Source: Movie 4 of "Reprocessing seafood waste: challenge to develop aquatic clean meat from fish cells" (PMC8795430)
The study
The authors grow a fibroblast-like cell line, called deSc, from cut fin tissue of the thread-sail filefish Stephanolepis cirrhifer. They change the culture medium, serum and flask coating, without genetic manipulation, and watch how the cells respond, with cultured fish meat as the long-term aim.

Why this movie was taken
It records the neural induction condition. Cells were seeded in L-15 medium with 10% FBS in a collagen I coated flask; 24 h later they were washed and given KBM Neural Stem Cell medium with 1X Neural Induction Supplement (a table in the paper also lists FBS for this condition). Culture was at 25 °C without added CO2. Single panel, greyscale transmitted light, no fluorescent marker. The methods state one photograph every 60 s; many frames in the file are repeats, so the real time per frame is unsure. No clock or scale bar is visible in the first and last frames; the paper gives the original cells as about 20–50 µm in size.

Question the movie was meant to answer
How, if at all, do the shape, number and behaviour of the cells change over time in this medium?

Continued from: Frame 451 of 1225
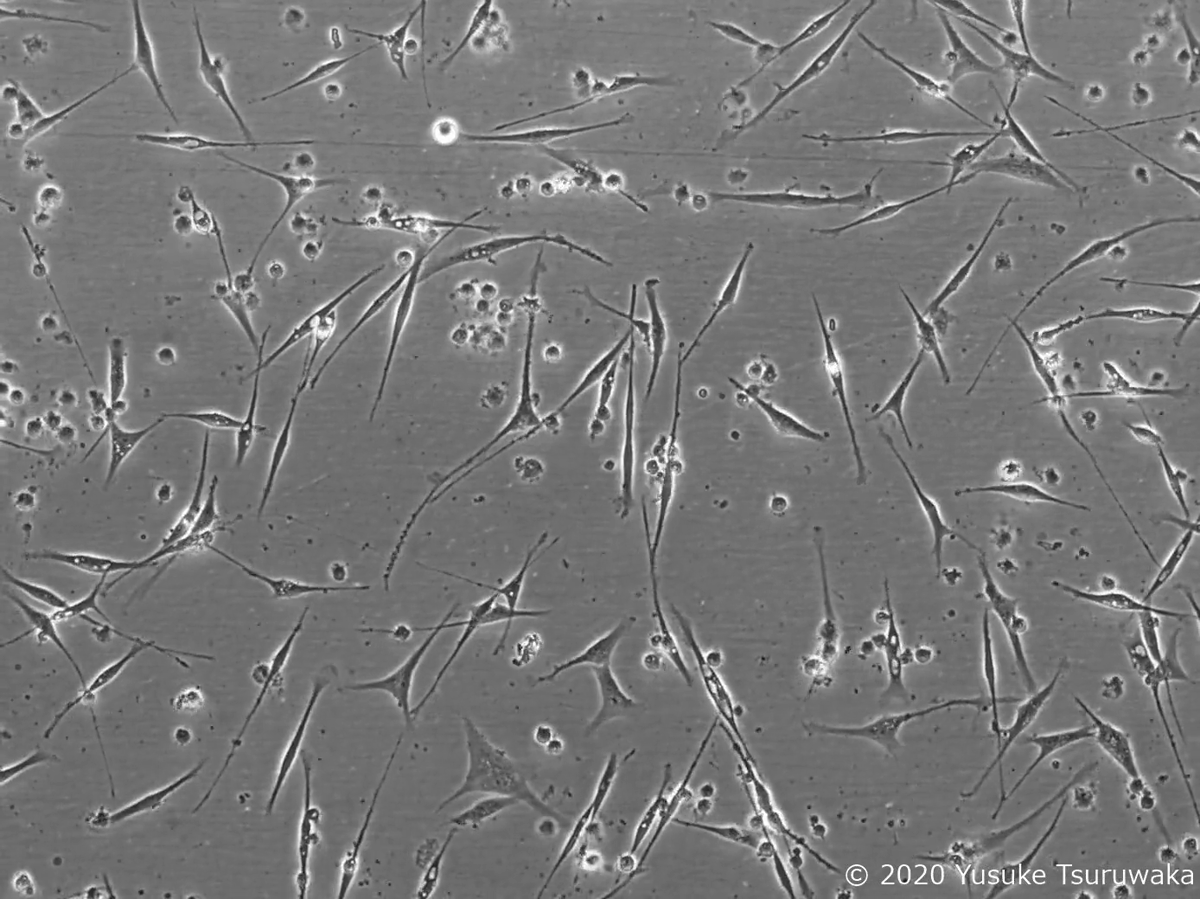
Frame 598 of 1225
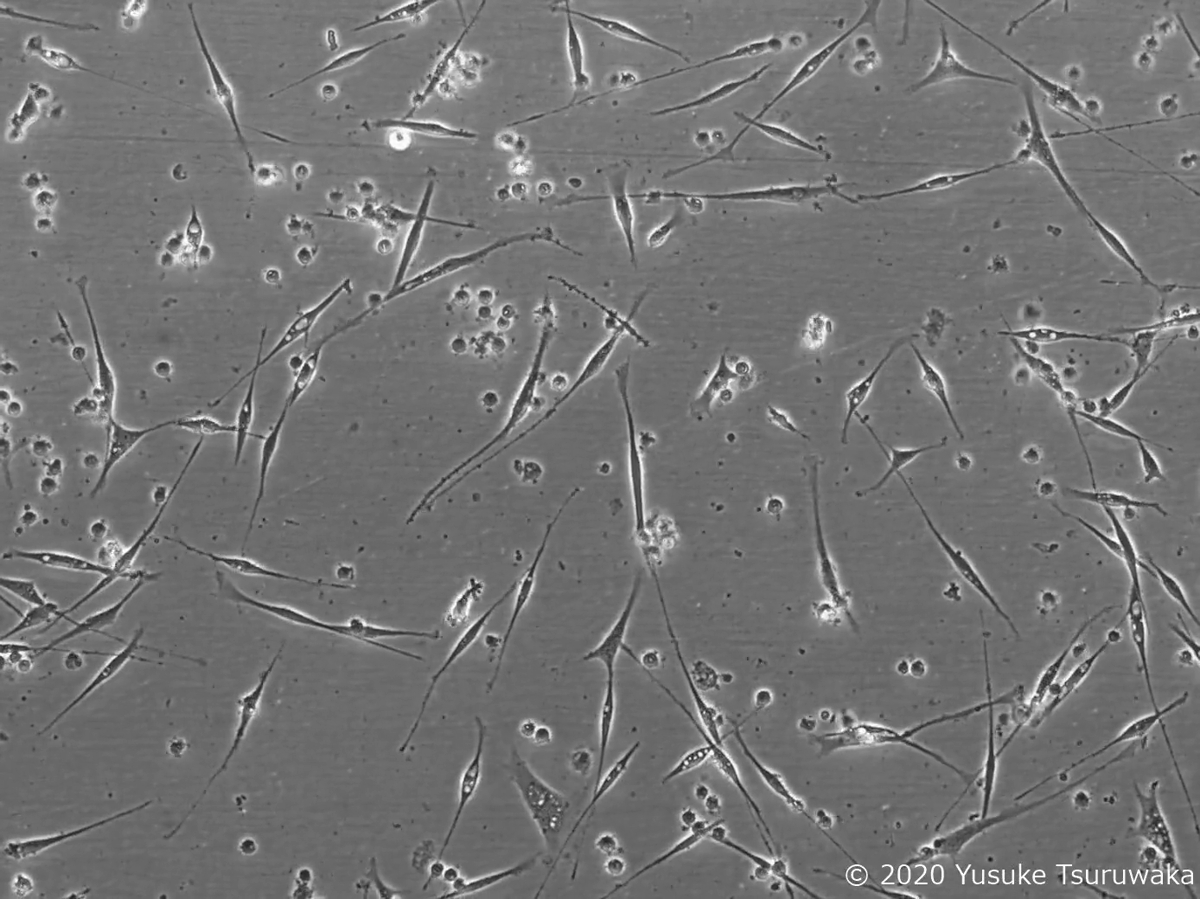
The deSc population has not stopped dividing. On the right, a horizontal spindle shortens and thickens, then reappears as two linked bodies that stretch end to end and crawl apart, the sequence expected of cytokinesis followed by respreading. Left of it, another spindle rounds into a bright sphere and later gives way to a small spindle and a star-shaped cell, probably its daughters.

Losses continue too: below centre, a granular spindle collapses early into a cluster of globules that persists, consistent with apoptosis. The bright sphere near the top has shifted but never divided, over far longer than the cells that did, so normal mitosis now looks unlikely; detachment or arrest fits better.

At the lower right, a vacuole-filled cell moves onto a flat neighbour until their bodies cannot be separated, through overlap, engulfment or possibly fusion. The three-armed cell is now a slim spindle, and survivors remain varied, motile fibroblast-like cells without a shared neural-like shape.

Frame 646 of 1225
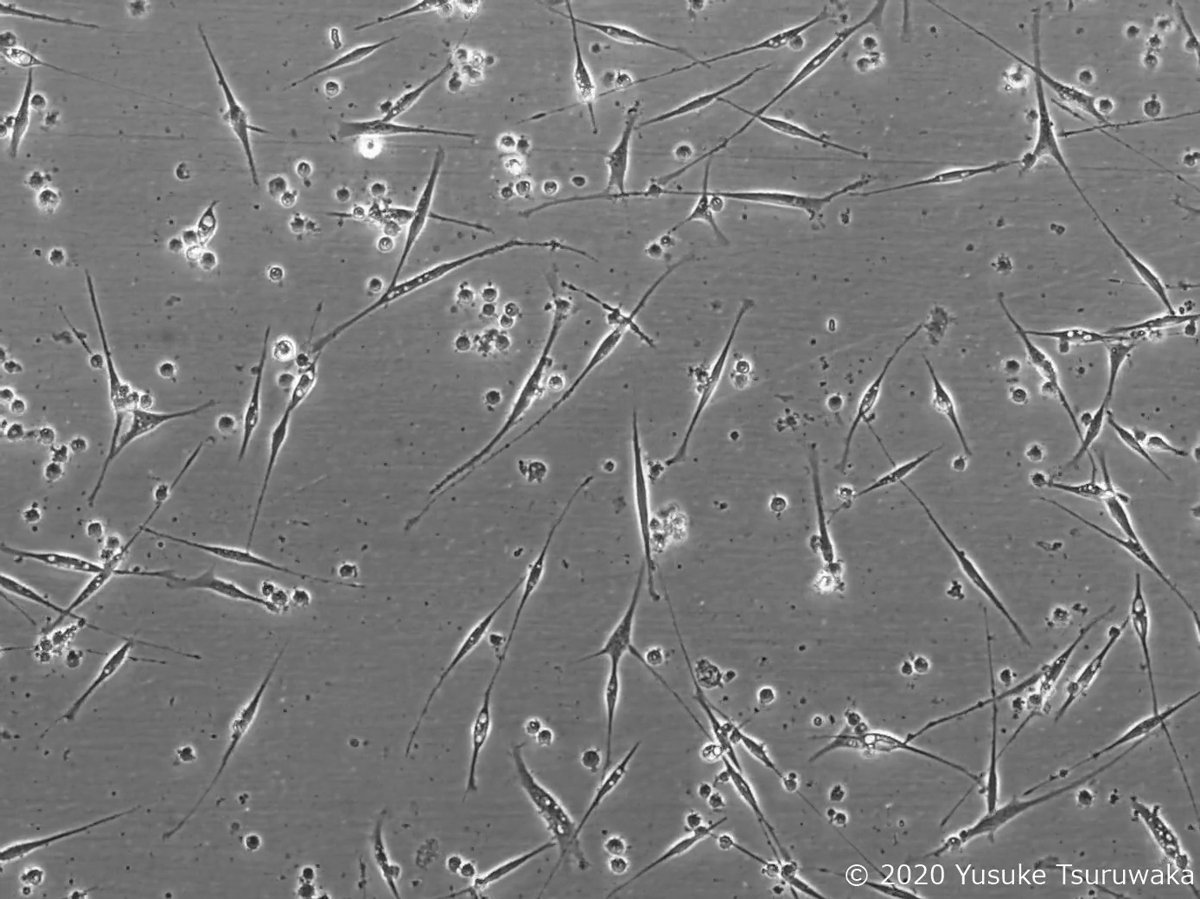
The deSc population loses more cells in this interval, while its survivors keep reshaping. Left of centre, the small cell bridging the triangular cell and a vertical spindle pulls in both processes, turns into a bright, lumpy body and ends as a dark globule, a sequence that fits apoptosis. Later a vacuole-bearing oblique spindle beside it rounds up just as roughly. It remains a bright ball without daughters, so detachment or death looks likelier than mitosis. The vertical spindle touching both stays attached, so death is not simply spreading by contact. Right of centre, another small spindle breaks into fragments.

Surviving cells still extend and polarise: a compact angular cell right of the centre stretches into a long spindle, and a teardrop-shaped cell above it becomes star-shaped. The broad flat cell near the lower edge narrows late, probably by withdrawing its lateral margins.

The bright sphere remains undivided, and I see no clear division. Cells switch between star and spindle shapes individually, consistent with fibroblast motility rather than a shared neural response.

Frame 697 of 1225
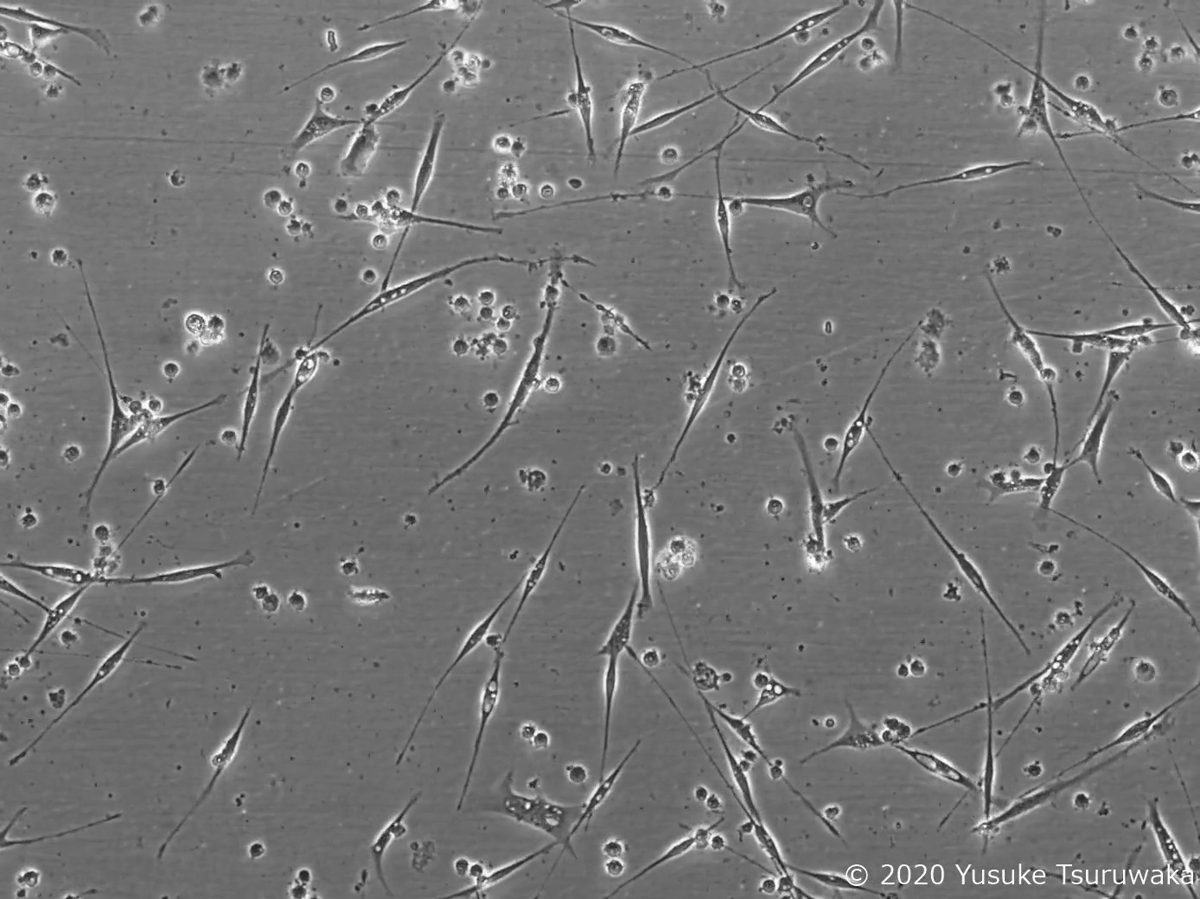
The deSc population suffers another wave of losses, but a cell that had looked lost recovers. The sphere near the top, undivided for so long, keeps its sharp, smooth outline for most of the interval, then puts out a thin edge and flattens into a broad, ruffled, granular sheet beside the spindle it was resting on. Spreading out as one cell means it was alive and had not divided; temporary detachment, or leaving a stalled mitosis without cytokinesis, would both explain the long rounding. The rough ball left of centre takes the other course and fades to a grey ghost, as expected if its membrane failed after death.

Other cells fail quickly: the upper-left spindle collapses into globules, one of the long crossed central spindles vanishes, and a teardrop-shaped cell right of centre disappears, probably by detachment or fragmentation.

Survivors still remodel. The flat cell near the lower edge widens again, so its narrowing was reversible. At the lower right, a flat triangular cell and a spindle are again distinguishable, favouring overlap over fusion. I see no clearly completed division or shared neural-like shape.

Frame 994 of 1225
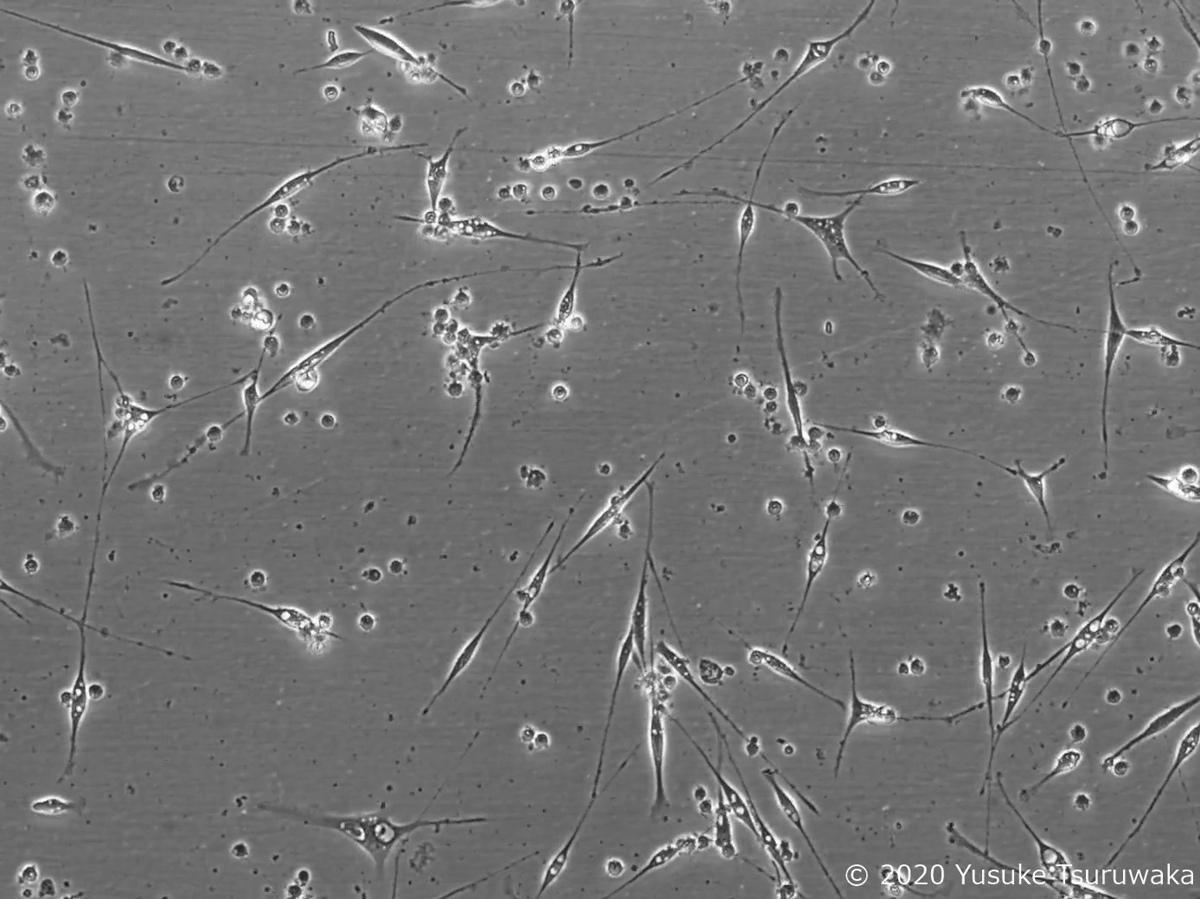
The surviving deSc cells now interact closely with the dead ones, while their own number keeps falling. The former three-armed cell moves into the remnant cluster beside it and branches into a Y, so its bipolar shape was reversible. Globules then pack around its body as its long lower arm shortens. Above it, a spindle's tip meets loose globules, which line up along it, probably because they stick to a contractile process. In other systems fibroblasts can engulf apoptotic cells [PMC5712531], but I see clustering here, not uptake.

Another upper spindle takes on bright lumps, then separates from a rough ball, either a dying neighbour or shed material. Beside the long curved spindle, a slender cell quickly loses its lower process; the bright rounded body there never divides, favouring detachment or death.

The flat cell near the lower edge migrates left and becomes star-shaped. At the left, fine processes now span several cell lengths, but stretching over sparse collagen explains this without neural fate. Attached, elongated cells drop by roughly a third over this long interval, and I see no clearly completed division, so the thinning has continued.

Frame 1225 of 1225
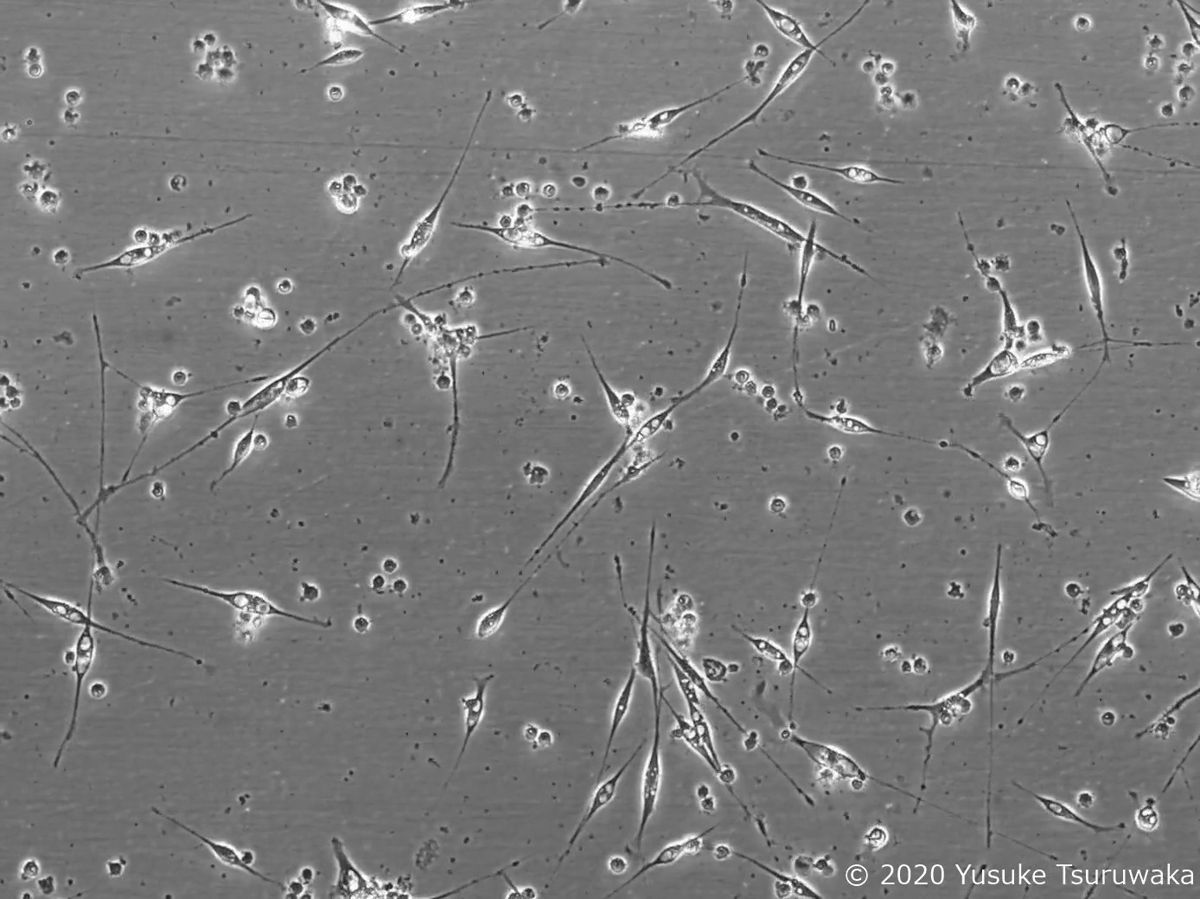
The surviving deSc cells end the movie still motile, and they carry cell remnants as they move. Right of the Y-shaped cell, a small cell loses its contact with the long curved spindle and contracts into a star, then repolarises and migrates to a central spindle with globules still clinging to it. Upper left, a spindle becomes lumpy, then crawls away and leaves a globule cluster behind, which fits remnants sticking to its surface better than uptake. A rough, bright outline therefore does not always mean death.

The central spindles slide past one another, and one draws out a thin, beaded strand, probably a retraction fibre. The Y-shaped cell stays put, perhaps anchored or failing. Most survivors now hold refractile vacuoles, which few cells had at the start; stress swelling, lipid storage or material taken up from dead cells could each produce them.

Numbers look roughly steady since the last note, with no clearly completed division. Overall, the population thinned from the first quarter onward, divided only occasionally and ended as sparse, slender cells. Individual shapes kept reversing, so the movie shows fibroblast-like plasticity and stress, and neural identity would need markers.

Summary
DeSc cells behave like fibroblasts: they adhere to collagen, extend and retract processes, probably through actin protrusion and actomyosin contraction, and round up to divide. Times are frame numbers because the real interval is uncertain and the recording probably has gaps. At frame 1 the field is well populated with spindles and some broad, star-shaped cells. Up to about frame 214 numbers hold, as cells that round, cleave and respread roughly balance those that bleb and break into remnants. Between frames 214 and 280 losses overtake division. Division does not stop then: cells still split between frames 280 and 430 and again, at least once, between 451 and 598; I saw no clearly completed division after that. By frame 448 the collagen is much barer and strewn with globules. Thinning continues to about frame 994, then slows. At frame 1225 a sparse set of survivors, most with refractile vacuoles and many with long, thin processes, still moves and carries attached remnants. Stress from the medium probably drives the thinning, but the movie cannot separate this from washing, serum change or imaging stress.

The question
The movie answers the question clearly for number and behaviour, but only partly for shape. Attached cells fall to roughly a quarter to a third of the starting population (compare frames 1, 448, 646 and 1225), with death outpacing occasional division. Survivors stay motile throughout. Broad and star-shaped cells become rarer: cell bodies narrow by about a third, while vacuoles become common. Individual shapes nevertheless reversed repeatedly: the three-armed cell became a spindle, then a Y, and one cell that stayed a smooth sphere from about frame 403 to 682 spread again without dividing. Slender cells were also present at frame 1, and low density alone permits stretching. The supplement titles this movie as differentiation "to neurofilaments", but those are protein filaments that transmitted light cannot identify. Neural induction is therefore not shown; that needs markers and a parallel L-15 control.

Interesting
1. Survivors develop long, fine processes, some beaded (frame 1225). These could be retraction fibres, stuck remnants or neurite-like varicosities. I am confident of the shape, not its cause; retraction fibres seem likeliest. Staining for actin and βIII-tubulin, with density-matched controls in L-15, would distinguish them.

2. Cell remnants persist instead of being cleared. The kymograph shows a globule cluster arriving near frame 715, jostling, then holding its place to the end; it includes what had been a vacuole-bearing cell, which rounded among globules near frame 660. Fibroblasts elsewhere can engulf apoptotic cells [PMC5712531], so deSc cells may be poor at it, or the remnants may adhere strongly. Persistence is clear; poor uptake is a guess, since some of the survivors' vacuoles could be swallowed material, stress swelling or lipid. Annexin V, pH-sensitive labelling of dead cells and a lipid dye would test it.

3. Losses slow late, leaving a resistant minority. This could reflect selection, adaptation or reduced crowding. I am moderately sure of the slowing, unsure of the cause. Lineage tracking, death dyes and re-exposure of expanded survivors would separate these possibilities.

